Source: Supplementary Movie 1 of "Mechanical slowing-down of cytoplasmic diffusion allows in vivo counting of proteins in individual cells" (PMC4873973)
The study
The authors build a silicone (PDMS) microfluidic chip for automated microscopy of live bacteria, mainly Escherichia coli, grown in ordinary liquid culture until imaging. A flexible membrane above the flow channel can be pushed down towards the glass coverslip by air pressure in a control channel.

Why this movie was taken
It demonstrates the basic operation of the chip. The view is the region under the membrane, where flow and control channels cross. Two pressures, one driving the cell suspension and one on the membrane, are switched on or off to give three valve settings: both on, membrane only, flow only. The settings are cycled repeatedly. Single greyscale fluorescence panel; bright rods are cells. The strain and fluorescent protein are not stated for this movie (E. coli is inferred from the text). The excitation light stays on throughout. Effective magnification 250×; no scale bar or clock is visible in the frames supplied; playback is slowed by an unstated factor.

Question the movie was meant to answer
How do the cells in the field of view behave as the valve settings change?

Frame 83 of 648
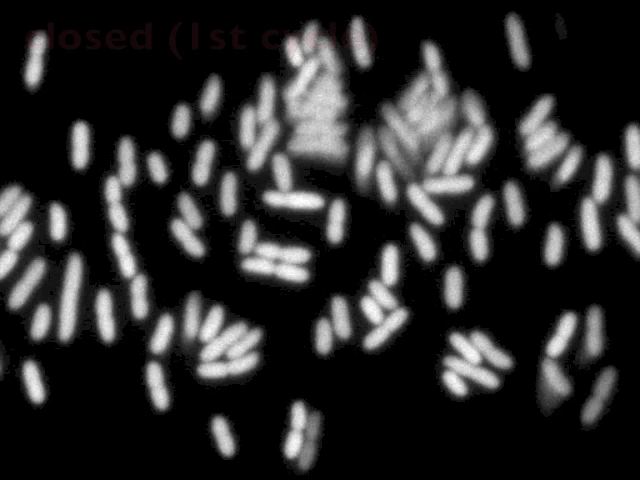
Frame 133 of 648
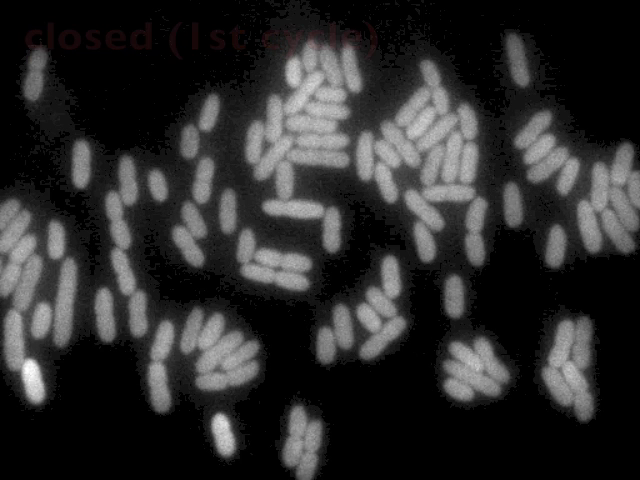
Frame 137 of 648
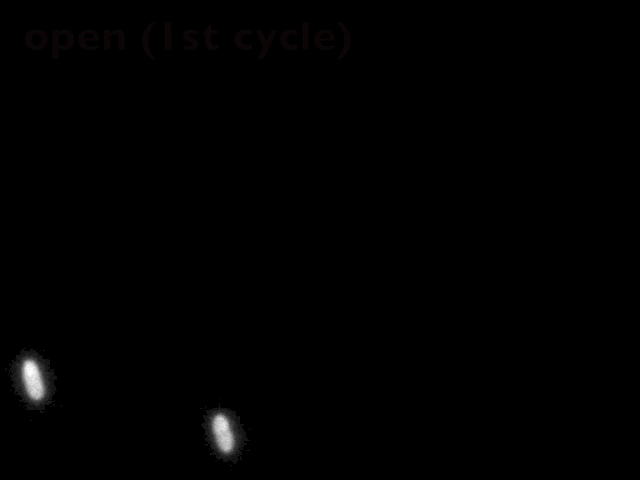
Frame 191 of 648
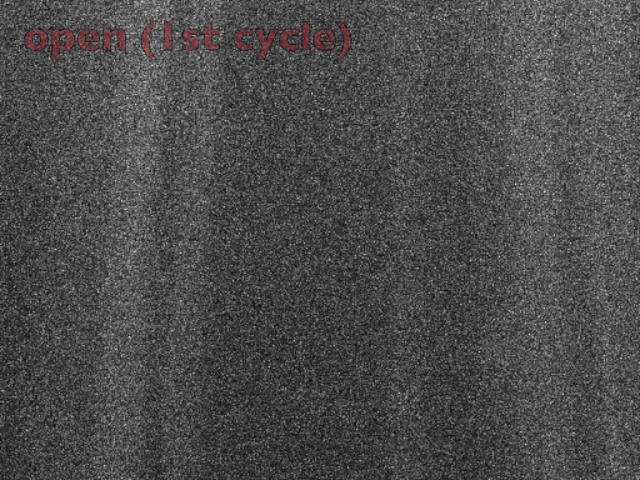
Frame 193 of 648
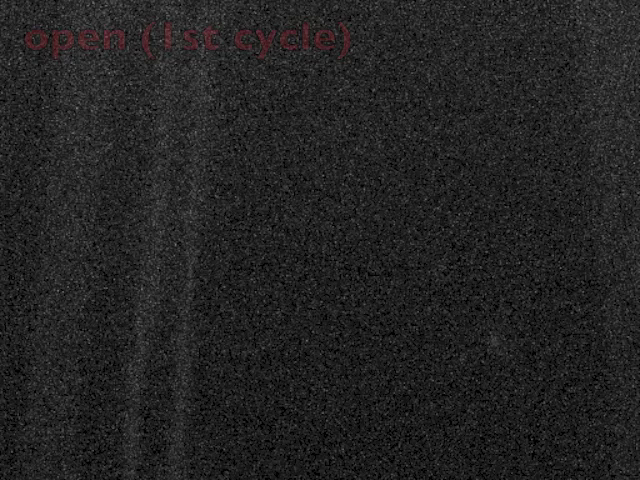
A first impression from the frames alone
Brightness falls from the upstream end to the downstream tip of rafts, possibly recording how long each cell has been in the light. Seen: in several held rafts the rods at the downstream tip look dimmer than the crosswise or slanted rods at the upstream end. Examples are the third-cycle central column (554-591), the second-cycle central jam (333-361) and some isolated downstream rods in the first cycle (111-130). There are exceptions, and no intensities were measured. Known: the excitation stays on, so fluorescent proteins bleach with exposure, and rods at the downstream tip have usually been in view longest. Inference: brightness may partly encode arrival order or time spent in the field, so differences between cells could be mistaken for expression noise. Stronger compression, tilt or uneven illumination could give a similar gradient. The notes treat brightness almost only as a display effect or as protein content.

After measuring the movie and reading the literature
Bacterial rafts dim unevenly, not by light exposure
In 15 of 22 packed groups of bacteria the leading cells were dimmer, a tendency that could be chance when counted by group, and brightness did not follow how long each of 93 tracked cells had been seen under the light.

E. coli slide under a pressed membrane, gather into rafts and are then pinned. The first reader saw dimmer rods at the downstream tips and asked whether brightness records time in the light.

Two limits come first. Time in view is only a minimum, because tracks break, and I could not reconstruct tip-versus-rear age inside each raft. Every frame is display-scaled, so fading shared by all cells is invisible, and no flat-field image exists.

The gradient is real in some rafts but weak as a rule. The upstream third was brighter in 15 of 22 rafts, a count chance could give (p 0.13). Field-wide it is clear only in the third cycle (rho 0.42, against 0.18 and -0.06). The third-cycle central column is the striking case, 158 at the tip and 214 upstream. Several rafts reverse.

Time in view did not predict brightness. In 93 rods tracked to closing, with crowding, orientation and position controlled, rho was -0.04 and the slope -0.08 +/- 0.07 % per frame. Had rods lost 0.2 % per frame, the test would have found it in 94% of runs even with 20 unseen frames on average, but in only 65% with 40. One within-rod estimate was borderline negative and another slightly positive.

Crowding was my own first explanation, and it failed for the gradient. Crowded rods are brighter in every cycle, and tracked rods brighten as others close in. Yet density differences between tip and rear matched the brightness difference in only 9 of 22 rafts, and a blur model with equally bright cells predicted 0.019 of the column's 0.303 log difference. It also predicted far too little spread overall.

What remains is a position trend with the same direction in all three cycles. Uneven light or membrane gap is my best guess, about 50%, but untested. The column is too steep for a fixed field effect and steeper than other cycles. Some of its tip rods dimmed before closing, so bleaching, flattening or individual differences may add there.

Bleaching is plausible in this system: in movie 9, wall cells fell from 1.04 to 0.70 of the flowing stream, although cells may exchange there.

The paper says light is normally on only when closed, mentions bleaching and warns of spillover. It does not, in what I read and viewed, relate brightness to raft position. PMC11368818 describes neighbour bleedthrough in colonies, which fits the crowding result and not the tip gradient.

Verdict: partly confirmed observation, unsupported residence-time reading, cause of the strongest column unknown. Raw frames with light off until closing would decide.

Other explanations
1. Bleaching by time in view: 10% as main cause, 35% as a minor part.
Against: at closing, 93 rods from 3 cycles, observed age vs brightness partial rho -0.04 (p 0.67), slope -0.08 +/- 0.07 %/frame. Within-rod slopes -0.082 [-0.155, 0.000], 0.027, 0.026 %/frame; with position added -0.05, 0.10 and 0.12, the last [0.007, 0.218], opposite to bleaching.
Power: an injected 0.2 %/frame loss is detected in 94% of runs with mean hidden age of 20 frames, 65% with 40, so small losses with long unseen histories are not excluded.
For: cycle 1's slope is borderline negative. In the cycle-3 column some tip rods fell (183 to 152, 201 to 178, frames 509-541) while one upstream rod did not (210 to 209). Movie 9 wall cells fall from 1.04 to 0.70 of flowing cells. Age within each raft was not reconstructed, so tip-versus-rear age is untested.
2. Flattening or height: 30% contributing. Tip rods drop again at closing (178 to 161, 152 to 145). But light per rod length also falls downstream in cycles 2 and 3 (rho 0.47, 0.43), which flattening alone should not cause. Height cannot be measured here.
3. Real differences between cells or chance arrangement: 30% for the column; plausible with 15 of 22 (p 0.13). Untestable without expression data.
4. Neighbour blur as cause of the gradient: 10%, contradicted by a check.
5. Display scaling: cannot create a within-frame trend, though clipping may exaggerate contrast.

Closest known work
PMC11368818 (opened by passages): light bleedthrough makes solitary bacteria dimmer and colony-centre cells brighter, simulated and seen in real microcolonies. Same: brightness goes with neighbours. Differs: microcolonies, not flow-assembled rafts; it does not account for the tip-to-rear difference here.
PMC4873973 (opened): spillover and bleaching are both named, with neither linked to raft position.
Not opened: PMC6271172 and PMC11180605, general photobleaching methods. Searches at checks found nothing closer.
Left as new: only an unexplained, weak directional trend, clear in one column.

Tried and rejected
Crowding as cause of the gradient: rejected by a check (9 of 22 rafts).
Track start vs closed brightness: no relation, but tracks restarted after closing, so replaced.
Age vs brightness per half-open frame: mean rho 0.15-0.18, opposite to bleaching, confounded by moving defocused rods.
Pixel noise as a bleaching gauge: not usable in compressed video. Late/early brightness ratio during closing has no consistent relation to position (rho -0.20, 0.02, 0.02).
Movie 9 gradient as proof of bleaching: vignetting would do the same. Checks failed with code errors and were rerun.

